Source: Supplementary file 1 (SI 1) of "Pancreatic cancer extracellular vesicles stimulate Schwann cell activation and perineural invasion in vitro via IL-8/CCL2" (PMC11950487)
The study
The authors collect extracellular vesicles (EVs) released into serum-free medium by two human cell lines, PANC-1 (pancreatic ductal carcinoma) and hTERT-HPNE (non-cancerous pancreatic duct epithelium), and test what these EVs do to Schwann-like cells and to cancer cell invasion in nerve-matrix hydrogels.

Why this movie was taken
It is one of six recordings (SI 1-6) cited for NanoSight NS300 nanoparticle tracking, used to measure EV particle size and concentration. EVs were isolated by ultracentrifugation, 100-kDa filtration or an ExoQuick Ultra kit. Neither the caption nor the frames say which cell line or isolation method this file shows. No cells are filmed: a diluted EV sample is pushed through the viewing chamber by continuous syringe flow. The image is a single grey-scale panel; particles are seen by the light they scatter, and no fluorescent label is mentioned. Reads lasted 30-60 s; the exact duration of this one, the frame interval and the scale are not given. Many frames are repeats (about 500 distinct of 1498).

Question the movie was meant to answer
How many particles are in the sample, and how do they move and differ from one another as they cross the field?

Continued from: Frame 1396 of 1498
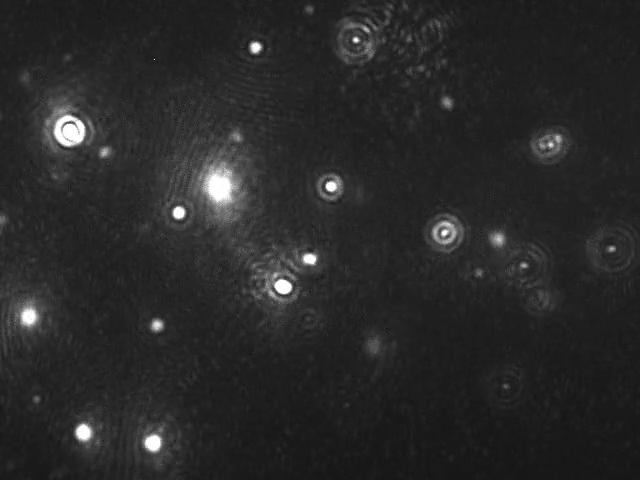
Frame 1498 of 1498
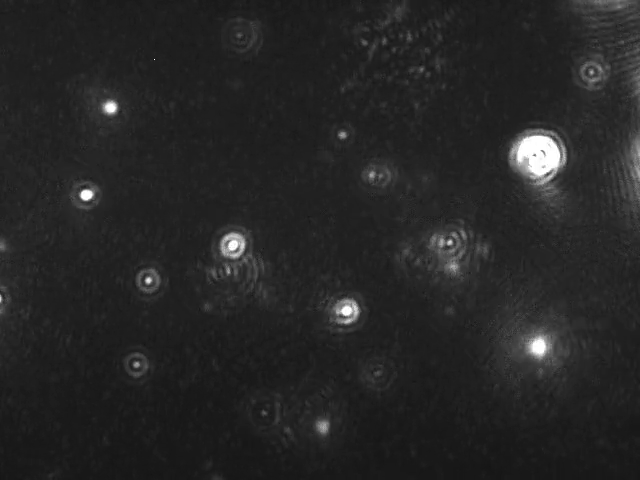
The flow makes a last clear demonstration of masking: the intense aggregate flares, races over a slower spot and hides it, then collapses to a diffuse glow while the spot reappears behind it, intact. The two were passing, and the spot's disappearance was not a loss. About two dozen particles are discernible by the end, back near the starting number; with so few in view this fall is no more than chance arrivals, glare and flicker would produce.

A very intense ringed newcomer drifts slowly while a bright spot below covers over three times its distance, again fitting flow layers rather than size. A close bright pair reaches the downstream edge nearly together, its gap varying and one member dimming, so attachment is unproven. The broad striped body hardly moves, its stripes clearest as bright particles pass, so interference probably contributes; it still shifts slightly downstream, which favours near-wall drift over firm attachment.

Overall, the sample is dilute and heterogeneous, but scattering alone cannot prove which particles are vesicles.

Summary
Duct cells release extracellular vesicles by fusing multivesicular endosomes with, or budding from, their plasma membrane. Once shed, vesicles have no motility: water jostles them while, here, syringe flow carries them. Real times are not given, so I use frame numbers.

The sample begins dilute and mixed, with about two dozen discernible particles (frame 1). By frame 190 nearly all have been replaced. Between frames 310 and 418, three bright scatterers that had looked like one clump separate, showing chance overlap. From frames 403 to 565, two intense scatterers throw changing fans of light, as tumbling uneven aggregates would, and hide weaker neighbours; both have gone by frame 640. Between frames 829 and 1018 a faster ringed body merges optically with a broad, creeping one and emerges ahead. The count wanders between about 25 and 35 with no lasting trend, as expected for chance arrivals plus masking. Drift differs about threefold across most tracked particles and is only weakly related to how much light they scatter, probably because laminar flow slows near the chamber walls. A speckled patch stays fixed throughout, probably residue; the related recording SI 2 has a similar patch at another place.

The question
The movie answers this partly. By eye, about 25-35 particles are discernible at once (frames 1, 190, 640, 829, 1018, 1207, 1396 and 1498), but without the observed volume and dilution this is not a concentration, and glare hides weak particles (frames 505, 526-544), a known limit when large vesicles are present (PMC3760643). It shows movement clearly: shared directional drift at unequal speeds, with Brownian wandering on top (frames 190, 565, 829). Each particle's jitter is independent of its neighbours', so it is thermal motion rather than a shaking chamber. It also shows clear differences: faint spots, ringed particles, paired bodies and flaring, irregular scatterers (frames 418, 505, 640). Some differences reflect focus and depth rather than size. Hydrodynamic size needs tracking with known scale and timing, and scattering cannot identify vesicles.

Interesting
1. Intense scatterers change their fans of light while keeping pace (frames 418-565). They are probably uneven aggregates, cell debris or isolation residue (fairly confident they are irregular; composition unknown). Ultracentrifugation has been reported to aggregate vesicles (PMC6459479), though this file's method is not stated. If carried into cell assays, they could contribute effects credited to vesicles. Test with cryo-electron microscopy, detergent lysis, and cell-free medium processed by each isolation method.

2. One pair stays together through many orientations before flaring like an aggregate (frames 418-544), while several other close pairs separate. It could be linked vesicles, an elongated particle or part of an aggregate (low confidence). Membrane dye with cryo-electron microscopy could tell; a dilution series should reduce chance pairs but not pre-existing stable ones.

3. A broad, defocused body creeps at about a sixth of typical drift, at a nearly constant pace (about frames 640-1234, although it is faint or hidden at times); a similar striped body is still creeping at the end. It probably rides in slow fluid near a chamber wall (moderate confidence); its continued motion argues against sticking. Such slow bodies stay in view longest and may be over-represented in tracks. Test with focal scans, a passivated chamber, buffer-only runs and stopping the flow.

